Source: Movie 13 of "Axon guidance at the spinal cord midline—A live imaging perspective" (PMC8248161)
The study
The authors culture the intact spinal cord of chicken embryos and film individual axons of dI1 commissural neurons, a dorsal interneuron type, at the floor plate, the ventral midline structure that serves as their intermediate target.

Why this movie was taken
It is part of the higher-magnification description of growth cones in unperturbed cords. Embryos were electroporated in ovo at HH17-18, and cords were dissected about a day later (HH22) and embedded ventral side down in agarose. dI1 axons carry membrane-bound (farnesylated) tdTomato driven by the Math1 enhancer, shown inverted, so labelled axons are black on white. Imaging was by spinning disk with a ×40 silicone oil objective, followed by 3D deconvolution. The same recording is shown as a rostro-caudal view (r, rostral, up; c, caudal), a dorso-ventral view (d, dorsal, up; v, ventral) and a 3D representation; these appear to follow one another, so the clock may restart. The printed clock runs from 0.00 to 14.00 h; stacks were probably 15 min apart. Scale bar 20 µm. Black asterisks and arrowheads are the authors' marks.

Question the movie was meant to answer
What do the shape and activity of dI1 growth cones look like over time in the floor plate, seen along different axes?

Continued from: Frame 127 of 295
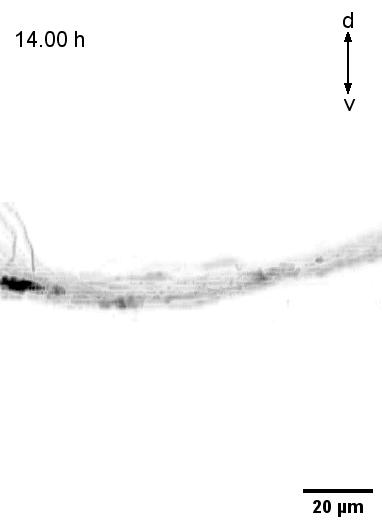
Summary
DI1 growth cones cross the floor plate by extending actin-driven protrusions and keeping the few that gain support, probably through adhesion and microtubules. At 0.00 h about ten sparse axons, at different stages, already grew straight and nearly parallel. Over 14 h, growth cones kept arriving, mostly averaging 20–40 µm/h, up to about 50 µm/h, and leaving thin shafts. Forks resolved into one leading branch within about an hour, for example at 1.50–2.25 h, 2.75–3.25 h, 5.75–6.75 h and 10.25–10.75 h, and a backward process was withdrawn by 4.75 h. One tip retracted about 23 µm between 11.50 and 13.50 h, and a stalled cone ended as a rounded bulb at 14.00 h.

The same recording seen along the dorso-ventral axis showed the path as a shallow arc with a mid-crossing layer 6–7 µm deep early on and about 9–10 µm late, reaching 12–13 µm where faint strands arched. Cones extended brief dorsal filopodia, for example at 3.25, 4.25 and 8.50 h, yet none visibly left this route. No axon visibly turned rostrally; in another recording of the same study turning happens beyond the floor plate edges, which lie about 140 µm apart, wider than this 110 µm field.

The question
Largely answered for shape, partly for dynamics. In the rostro-caudal view (frames 1–62), growth cones alternate between splayed or forked shapes, often advancing more slowly, and slender shapes, often advancing faster. The 9.25–10.75 h sequence (around frame 44) shows this best, but the link is not strict: a looped cone at 8.25 h and one leaving a stout dorsal projection behind at 5.25–5.75 h kept moving at about 30–40 µm/h. Matching the two views in time and position shows that the strongly labelled cone at 0.75 h was under 2 µm wide rostro-caudally but about 6 µm tall, against 3–4 µm for a blurred shaft: a thin upright blade. This fits other work in chick, where growth cones are intercalated between floor plate basal processes that are broader along the crossing axis than rostro-caudally (PMC7775108). The dorso-ventral view (frames 71–127) adds mainly dorsal filopodia about 4–10 µm long, most gone by the next stack; one lasted from 11.50 to 11.75 h and a stouter projection from 5.00 to 5.75 h. The 3D section (frames 128–295) replays the recording with rotations at 3.25, 8.50 and 11.50 h, which tie the marked dorsal filopodia to individual cones. Overlap and axial blur still limit single-cell tracking, and sampling every 15 min misses faster events.

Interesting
1. Caudal arms won about six of nine forks, although these axons normally turn rostrally later. That could be chance, a local cue or tissue tilt, so confidence in any bias is low. Score many forks blind, and repeat after disrupting Shh or Wnt signalling.

2. Visible filopodia project mostly dorsally, with rare ventral ones (1.25 h). Commissural axons run between floor plate cell bodies and the basal lamina (PMC7775108), so the lamina might limit ventral probing, or cell bodies might be sampled. Confidence is moderate for the bias, low for the cause. Label laminin and floor plate membranes, film at intervals of seconds, then locally degrade the lamina.

3. A growth cone opened into a loop about 10 by 5 µm at 8.25 h and closed it within half an hour without stopping. It may have passed around a floor plate basal process and rejoined. Confidence is high for the loop, low for the cause, since the floor plate is unlabelled. Film with labelled floor plate cells, and test whether loops and forks coincide with basal processes.

